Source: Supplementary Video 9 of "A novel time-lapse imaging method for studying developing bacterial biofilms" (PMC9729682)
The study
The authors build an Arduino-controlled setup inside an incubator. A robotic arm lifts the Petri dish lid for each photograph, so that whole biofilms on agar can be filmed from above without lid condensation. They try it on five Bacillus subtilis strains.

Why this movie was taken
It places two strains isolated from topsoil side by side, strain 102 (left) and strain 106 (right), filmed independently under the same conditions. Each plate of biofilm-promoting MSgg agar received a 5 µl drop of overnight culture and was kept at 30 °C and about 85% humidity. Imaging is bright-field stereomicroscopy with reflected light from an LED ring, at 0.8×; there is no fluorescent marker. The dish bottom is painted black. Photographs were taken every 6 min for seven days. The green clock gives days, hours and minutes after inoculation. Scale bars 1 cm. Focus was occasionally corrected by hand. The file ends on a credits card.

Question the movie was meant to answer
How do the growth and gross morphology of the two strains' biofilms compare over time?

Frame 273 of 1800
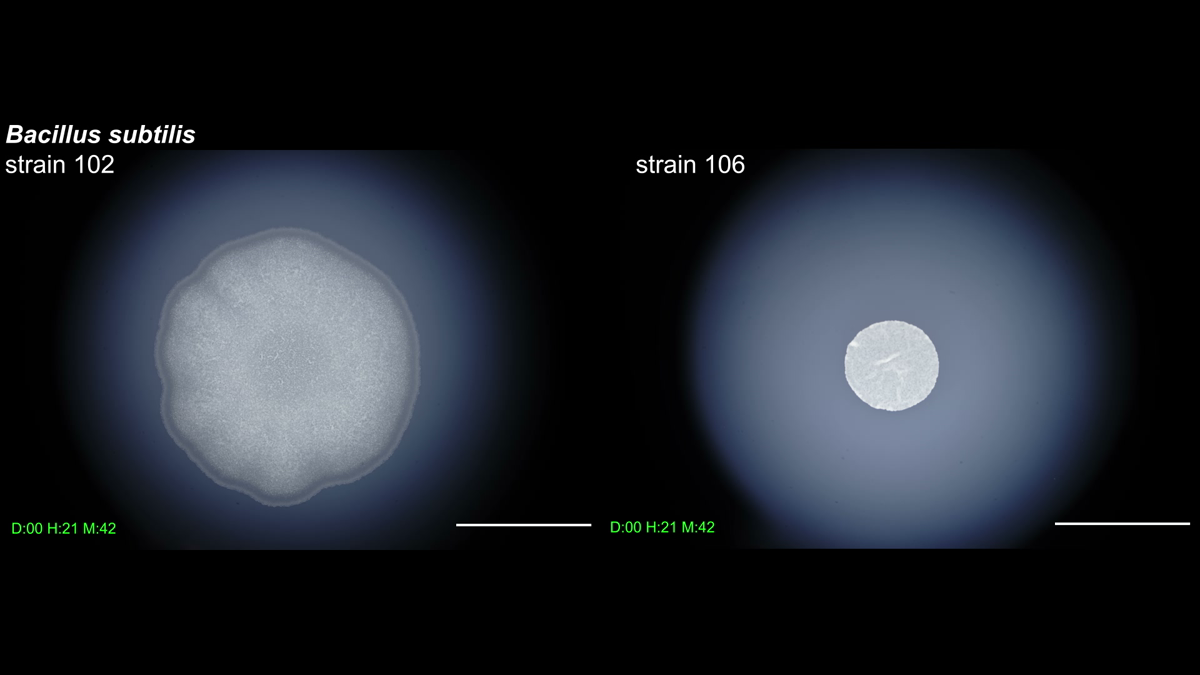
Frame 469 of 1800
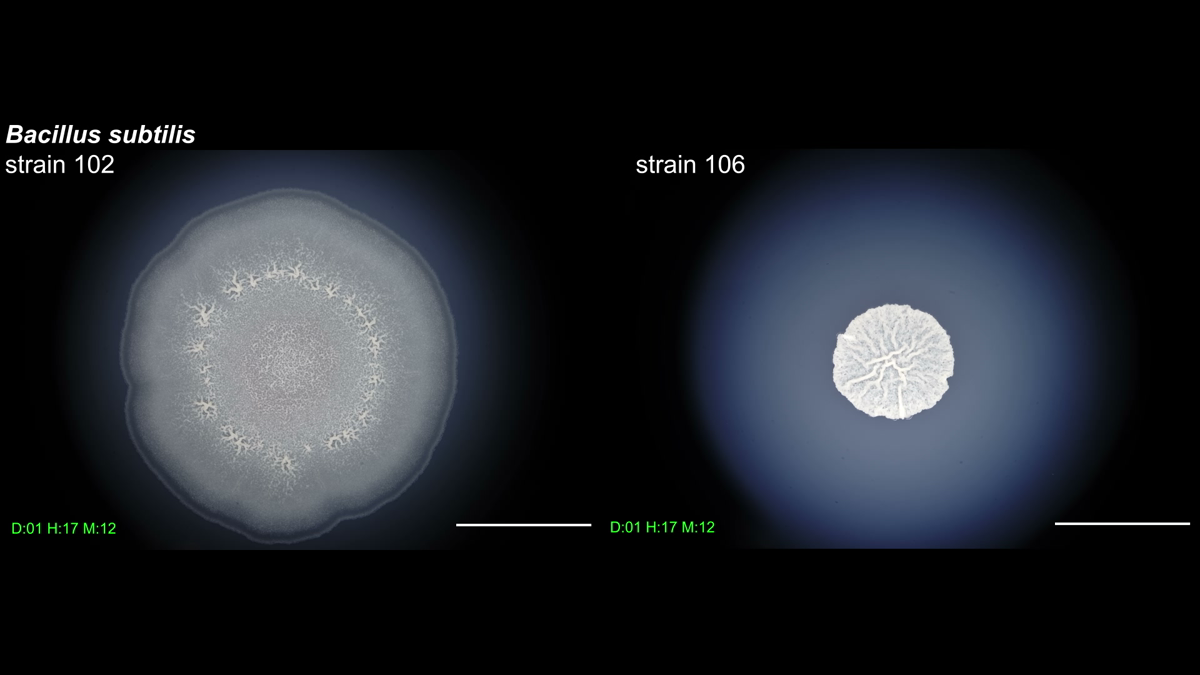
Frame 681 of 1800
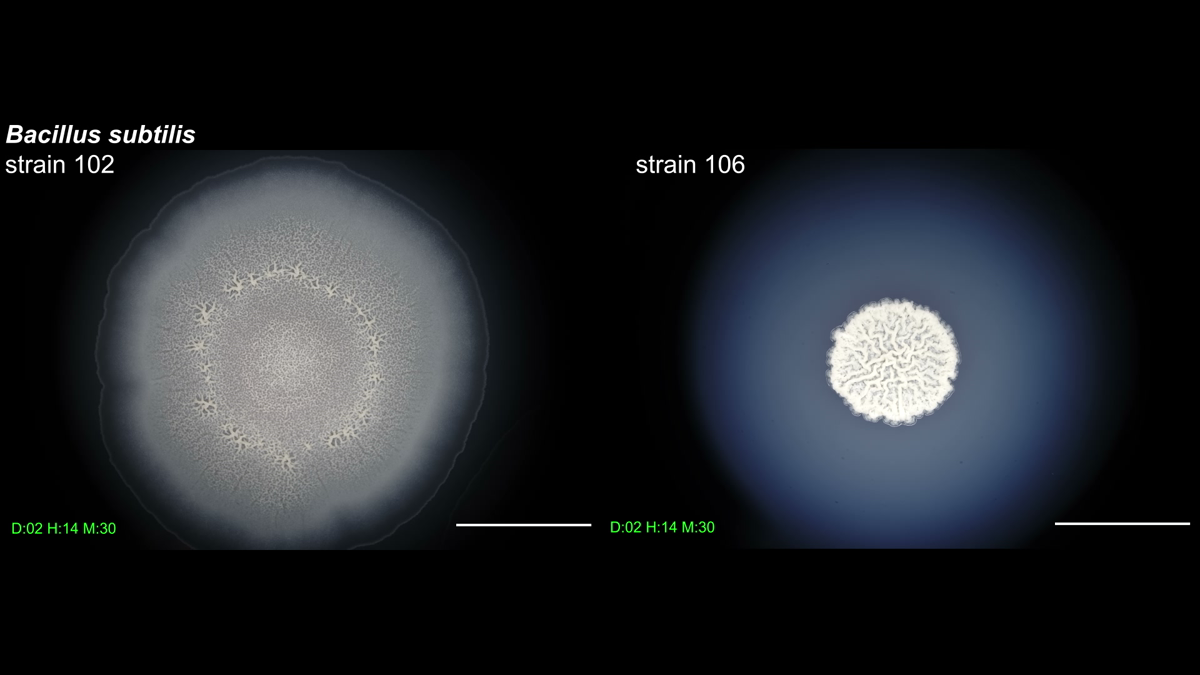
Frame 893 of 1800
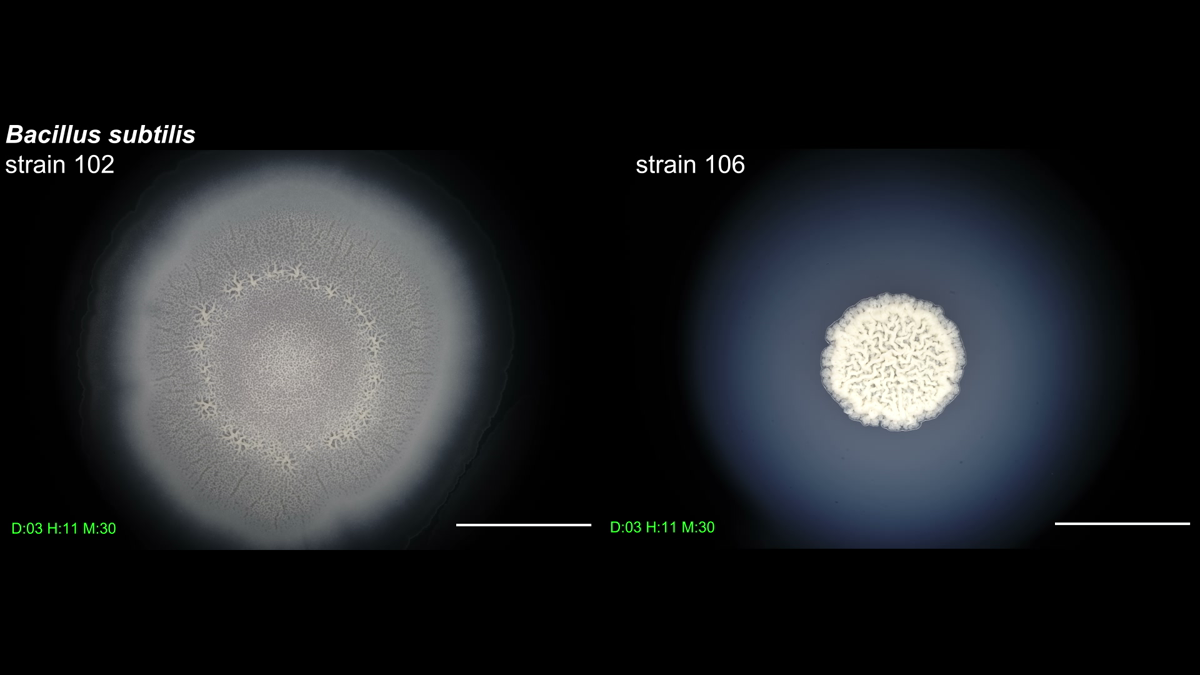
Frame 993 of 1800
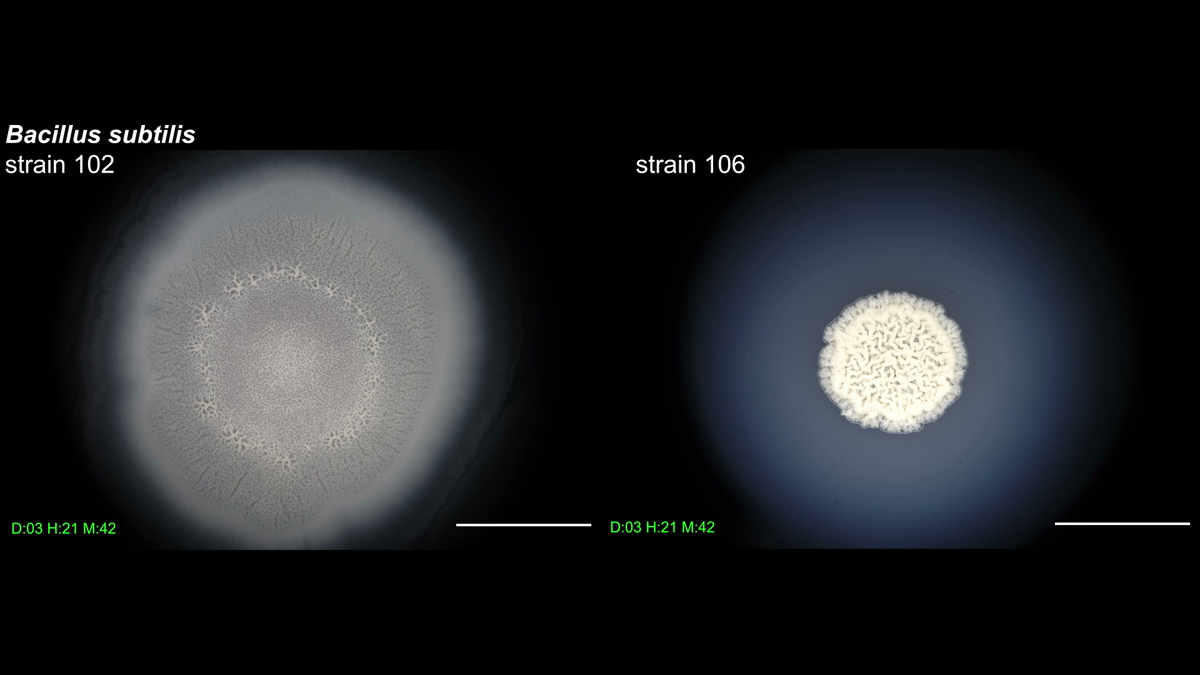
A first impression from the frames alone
A permanent ring forms close to where the early branches stalled many hours before. Seen: the early branches pause at 12.5-13 mm by about 7 h. From about 25 h, discrete folds or thickenings rise on a ring of nearly that size, and they stay put for the rest of the week while the edge moves far beyond. Inference: the brief stall may leave more cells, matrix or liquid at the old tips and gaps, forming a template that buckles about 18 h later. A nutrient or oxygen threshold at that radius is an alternative. The delayed, discrete memory of a spreading episode is not explained by the background.

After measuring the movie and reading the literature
Biofilm folds rise where early branches stalled
In one filmed colony of a soil strain of Bacillus subtilis, the folds that appear about a day after inoculation and stay in place all week rise preferentially at the angles, and close to the distances, where the colony's early branches had stopped about 16 hours before.

Everything below concerns one colony. The tests that would show cause (a second colony, a changed stall radius, a matrix marker, height) could not be run.

Strain 102 spreads in two stages. From about 5.5 h, thin branches shoot from the drop at about 2 mm/h. At 7.1-7.7 h they nearly stop at 13.1-13.3 mm diameter; gaps fill, and a rounded edge creeps outward at 0.25-0.5 mm/h. From about 23-24 h, with the edge already near 21 mm, star-like folds rise on a ring of 13.4 mm and stay for the week.

I asked whether the two events share places as well as size. A refocus at frame 244 had shifted and shrunk the picture, so early frames were registered to later ones first. Fold amount then follows outline protrusions of 7-9 h at zero lag and better than every rotation, while the edge of the same hour as the folds predicts little. At 29 h fold signal is about five times stronger at the 21 tips than at gaps, and tips lie 1.8 degrees from a fold cluster against 4.4 by chance. Branches that reached farther have folds farther out, r = 0.80, although one rotation reached 0.78. Tips keep their link with the later edge held constant, and the reverse link nearly vanishes.

Some measurements go the other way. All 21 tips have a fold within 3 degrees, but 19.9 would by chance. Fold radius fits the filled-in outline of 9.5-11 h best; the 7.4 h outline, with its deep gaps, does worse than a circle. Folds sit 0.33 mm beyond the tips. Fold sites turn slightly dark at 14-18 h, so no bright heap persists.

The link in place is therefore seen; what carries it is not. A change from surfactin to matrix expression at dendrite ends, known in sliding colonies, or cells held at tips by surface tension, would fit. So might a liquid or agar imprint, or an age contour.

The authors describe the 7 h star and print the later ring in Fig. 6, but the passages read do not connect them. The nearest precedent is a swarm halted by antibiotic, whose islands template a wrinkled band; what is left as new is an unforced stop matched to single branches. Strain 108 keeps a ring near its waiting drop edge in three of three replicates, a looser parallel without branches.

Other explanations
1. Nutrient or oxygen threshold at fixed radius (about 8% alone): predicts a smooth circle without tip preference. Against: tip/gap selectivity and a worse fit for a circle (3.7-4.0 px) than for the 9-10 h outline (2.4-2.6 px). For: the circle beats the 7.4 h outline itself. It may set timing.
2. Later lobes and notches of the edge place the folds (about 8%). Against: partial correlation nearly vanishes once tips are included. For: the 11 h outline still fits radius nearly as well as the best.
3. Age contour: folds form in tissue laid down at about 9-10 h, whatever happened then (about 12%). For: best radial fit is at that time. Against: does not explain tip preference or why that hour. Not fully separable here.
4. Imprint in agar or liquid film (contact line, surfactant film edge) rather than in cells or matrix (about 12%). Fits the same map; needs height or fluorescence.
5. Camera shift or refocus: corrected, best lag 0 deg; not the source.
6. Bright inner zone reaching this radius at about 25 h: seen in the radial mean. May set timing; does not by itself give tip-matched sites. Not tested further.

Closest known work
Nearest: PMC7963483 (opened), Grobas 2021. A B. subtilis swarm front halted by kanamycin forms multilayer islands just inside the arrested front, and wrinkles appear in a band by 36-40 h; they call the biofilm 'templated' by this. Same: arrest site templates later wrinkles. Left as new: no imposed antibiotic, and a match to individual branch tips in angle and radius.
PMC4403855 (opened), van Gestel 2015: dendrites, then petals at their ends, srfA then tapA. Same: two stages pivoting at the tips. Differs: passages read describe outgrowth, not later fixed folds.
PMC1501027 (opened), Fall 2006: tendrils first, then film between them, wrinkled surface. No mapping of tips onto wrinkles in passages read.
PMC4616241 (opened), Ke 2015: cells accumulate at tendril tips, stopped by surface tension. No later folds in passages read.
PMC12934947 (opened): swelling gel and wrinkling from PGA and EPS; no memory of an early front in passages read.
Abstracts only: PMC6491038, PMC5863959, PMC9200279, PMC5296600.

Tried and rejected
First edge tracing picked up the scale bar and field border; repeated with a time-dependent limit. First strain 108 and 106 kymographs were off-centre, redone in a check. Registrations 157 to 202 and 244 to 346 were unreliable and not used. Fold within 3 deg of every tip: 21 of 21 but 19.9 by chance, not used. Gaps as fold sites: rejected. Continuous bright trace from tip to fold: not found, inverted at 14-18 h. The raw 7.4 h outline as predictor of fold radius: worse than a circle. Not possible here: second strain-102 colony, altered stall radius, surfactin mutant, matrix marker, height.

